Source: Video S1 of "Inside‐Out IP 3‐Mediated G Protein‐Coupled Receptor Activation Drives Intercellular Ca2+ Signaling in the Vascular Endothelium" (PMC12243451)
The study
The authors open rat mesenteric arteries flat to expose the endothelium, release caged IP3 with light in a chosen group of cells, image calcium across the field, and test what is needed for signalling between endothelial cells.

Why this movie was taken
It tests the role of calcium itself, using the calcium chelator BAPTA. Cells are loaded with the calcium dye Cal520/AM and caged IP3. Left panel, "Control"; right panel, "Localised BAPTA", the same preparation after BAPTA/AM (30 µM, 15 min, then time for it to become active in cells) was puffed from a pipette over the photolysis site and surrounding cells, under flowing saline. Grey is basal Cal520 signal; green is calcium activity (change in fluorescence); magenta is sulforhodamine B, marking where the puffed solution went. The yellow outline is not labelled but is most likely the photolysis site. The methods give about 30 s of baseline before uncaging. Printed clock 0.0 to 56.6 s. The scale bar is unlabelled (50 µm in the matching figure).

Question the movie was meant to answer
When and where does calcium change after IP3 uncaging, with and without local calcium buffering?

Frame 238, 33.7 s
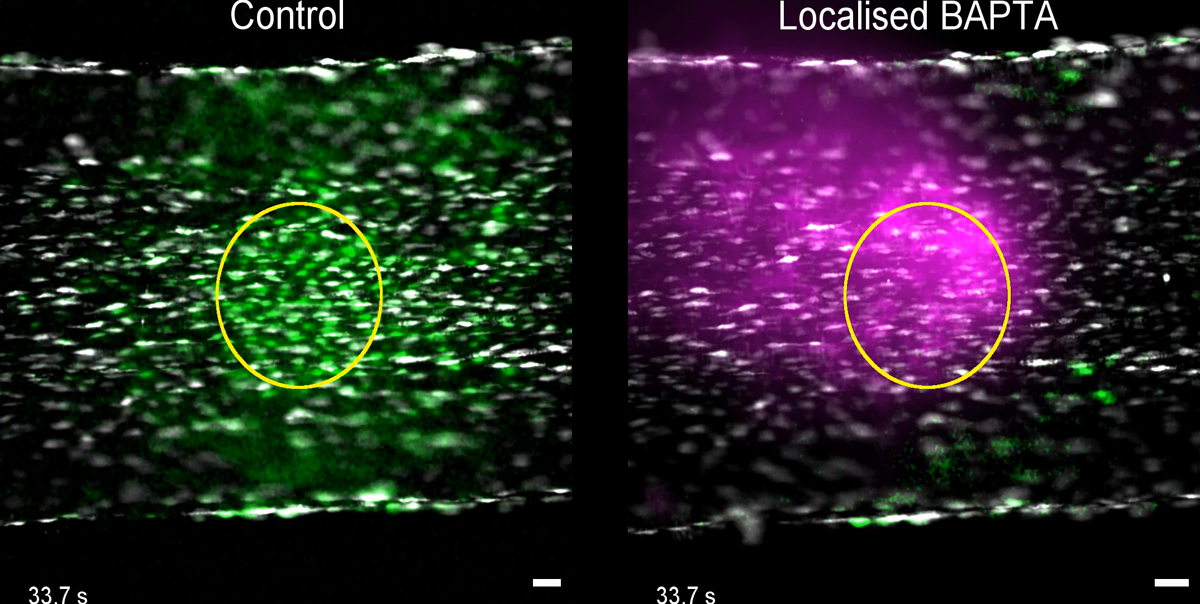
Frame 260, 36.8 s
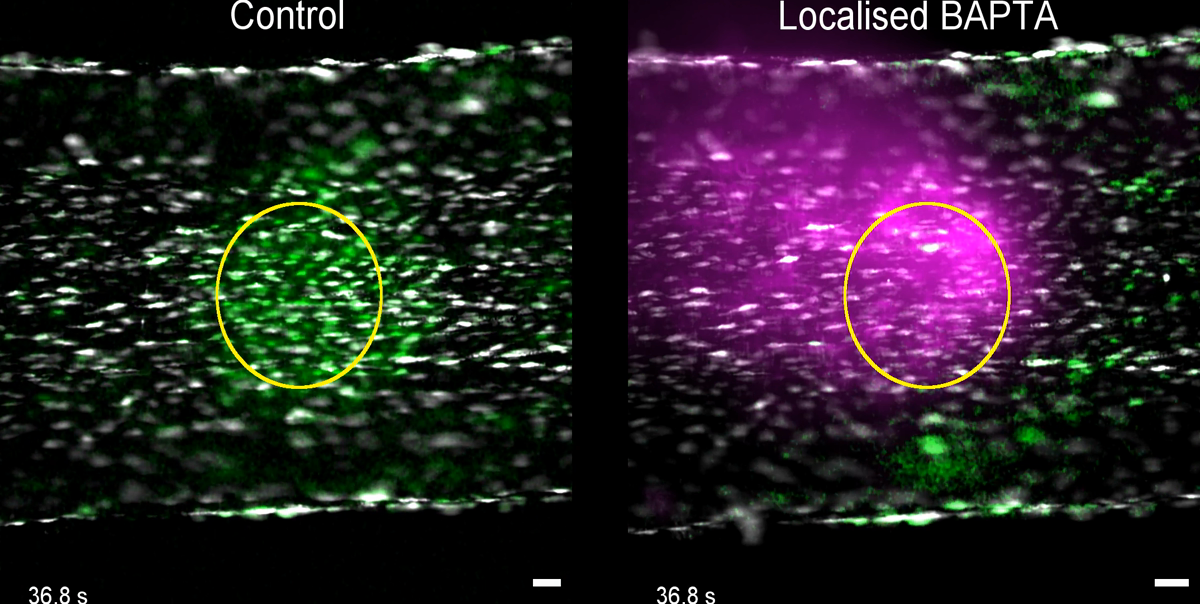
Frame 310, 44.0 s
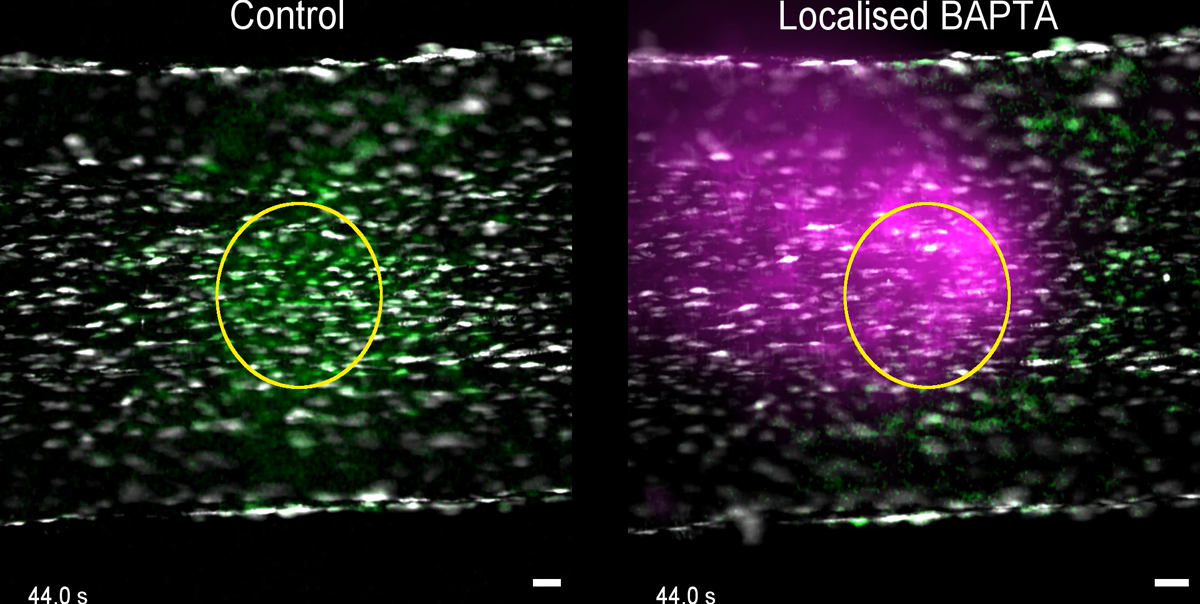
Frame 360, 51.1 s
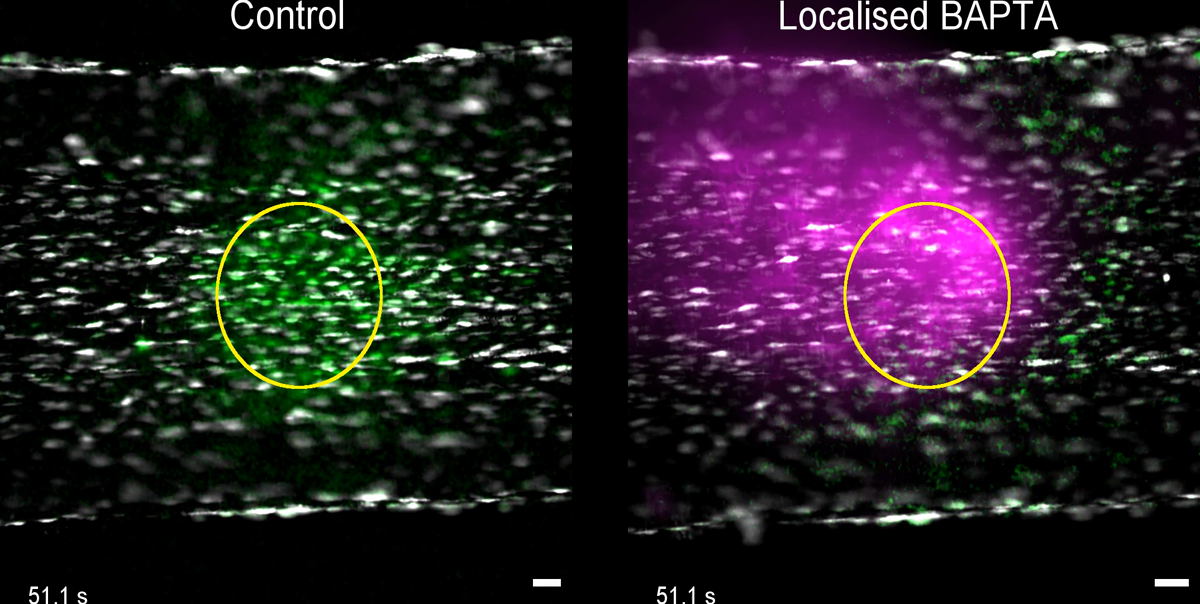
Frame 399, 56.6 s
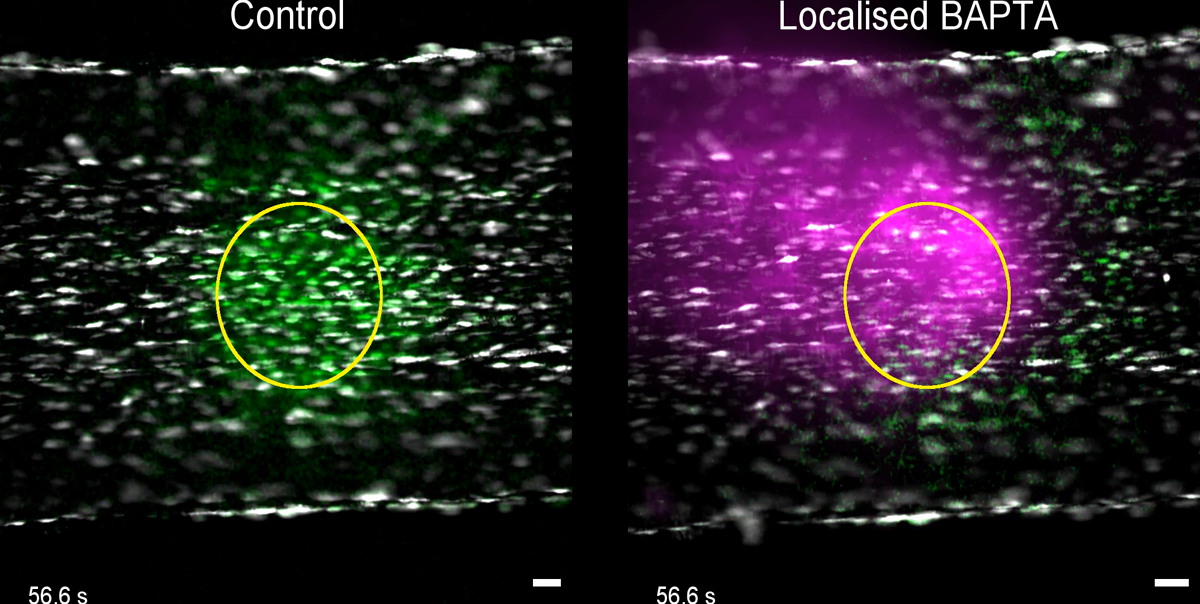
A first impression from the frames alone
Calcium activity moves inward, toward the IP3 source. The frames show outer unpuffed cells peaking at about 37 to 41 s, then a band along the plume border, then cells in the lower patch rising from about 45 s and reaching deeper by 56.6 s. This reverses the control order. Inference: three causes compete. A BAPTA gradient could delay threshold crossing in proportion to loading, so the front would be a read-out of buffer and not a travelling signal. A real return wave could carry calcium or messenger back into the patch. On the vessel-axis side, where some cells near the field margin become active early, a wave could also have entered from outside the view. Graded buffering would let delay serve as a map of effective BAPTA per cell.

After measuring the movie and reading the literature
Calcium seems to creep inward under graded buffering
In one artery with a calcium absorber puffed over the trigger site, calcium rises look as if they move inward; around the edge this mostly follows how much absorber the cells probably hold, and the late rise in the trigger cells resembles one seen without absorber, but a slow return signal is not ruled out.

First, the limits: this is one preparation, without a puff-only control, a BAPTA dose series or a wider field, and dye and distance are strongly collinear. The order of events is seen; its cause is inferred.

Uncaging IP3 normally sends calcium outward from the lit disc. With BAPTA over the disc, outer cells, then the plume border, then the lower disc brighten. Half-rise time falls with distance in 219 responding cells (rho -0.27; -0.56 in 78 bottom cells), against +0.80 in 424 control cells. The impression is therefore real for half-rise. It is absent for 20% onset (rho -0.06, 78 border cells) and in nearly dye-free cells at the bottom and right (26 and 42 cells).

At the border, dye is the better predictor. In 170 cells outside the disc, half-rise follows sulforhodamine at fixed distance (partial rho 0.48, 95% 0.33-0.60), while distance at fixed dye adds 0.13 (-0.03 to 0.29). The rise lengthens from 2.8 s in dye-poor cells to 15.6 s in well-loaded border cells. Graded buffering would do this to a delayed outward response. Against it, rise duration keeps a distance term at fixed dye (-0.29, -0.51 to -0.06).

In the disc the answer is less clear. These cells had already answered weakly at the flash, and their late rise resembles the second phase of the unbuffered control disc in timing and size, though that measure is blind to exact start. The late amplitude follows the immediate response (rho 0.83, 47 tiles). Video S2's control shows the phase; calcium-free Video S3 does not, which suggests calcium entry but compares different preparations.

My first test found no depth order (30 tiles, p 0.33), but simulation showed that it would miss a real front more than half the time. A hinge fit instead gives later starts deeper (rho -0.39, p 0.035): about 45 s across most of the lower disc, 48.75 s in the deepest, faintest row. Dye does not explain that lag: at equal depth, low- and high-dye pixels start within 0.5 s. At equal dye, deeper pixels start 0.5-3.25 s later with overlapping intervals. The BAPTA rise also starts before the control turns upward (48-51 s), possibly because control decay hides its start. A slow return signal therefore stays open, at about 20%.

The paper reports only an outward response, although Figure 1C plots delayed outer transients and the late in-patch rise. I found no open paper describing an inward order of this kind.

The reader's caution that the front may read out buffer is supported at the border, but delay does not map dye within the disc.

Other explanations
1. Return wave or messenger re-entering the border and lower patch (about 22%). For: border slope of 15-17 px/s is close to the lag across the patch (about 3.75 s over 58 px), tile hinge rho -0.39, p 0.035 (30 tiles), and the rise starts at the band next to the patch (about 40 s) before the patch (45 s); the depth lag is not explained by dye. Against: distance adds nothing to half-rise at fixed dye in 78 border cells, no inward order at 20% onset, rows between y 320 and 378 start together within error, and patch cells had already answered at the flash.
2. Wave entering from outside the view (about 4%). For: a few early right-margin cells. Against: 42 low-dye right cells show no order with distance; the kymograph has a V near 200 px, spreading both ways.
3. Spontaneous activity (about 3%). For: an upper-right cluster is active before the flash. Against: cells with large baseline events were excluded and 219 cells change after the flash. A puff without uncaging is missing.
4. Display, lamp, drift or compression (about 3%). For: control tiles share a 47.5 s break. Against: frame changes are not shared between panels (r -0.18), the left loaded region stays flat, shift is zero. Threshold effect of a graded amplitude can exaggerate the apparent deepening.

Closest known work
PMC12243451 (source, opened): nearest. Same movie; Figure 1C plots the delayed outer transients and late in-patch rise. Left as new: the inward half-rise order and its link to dye, in one preparation.
PMC9328419 (same method, opened by keyword): local IP3 uncaging and outward waves in mesenteric endothelium; no BAPTA passage found.
PMC5640625 (astrocyte waves, opened by keyword): near and far wave routes; nothing on BAPTA or inward order found.
PMC6312409 and PMC3531288: search openings only, not opened.
That added buffer slows and lowers a calcium rise, and that calcium entry can follow IP3-driven release, is established knowledge. My searches found no open paper with this apparent inward front, which is not proof of absence.

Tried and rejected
6-SD onset: flat in BAPTA because the weak immediate response and light left after the flash make cells look early; replaced by half-rise after 33 s, with 20% onset as check. Simultaneous rise at all patch depths, my first conclusion: withdrawn, since the half-rise test had 35-48% power for a front and the tile hinge test 3-13%, while the hinge fit on data gave p 0.035. Dye delays the patch rise: not supported. Piecewise fit with free slope gave break against depth rho -0.31, p 0.095, the same direction. Shared lamp or encoding steps: rejected. Side result, not pursued: low-dye outer cells fired later than the same positions in control (34.6 against 32.0 s, 26 bottom cells; 38.7 against 32.6 s, 42 right cells).

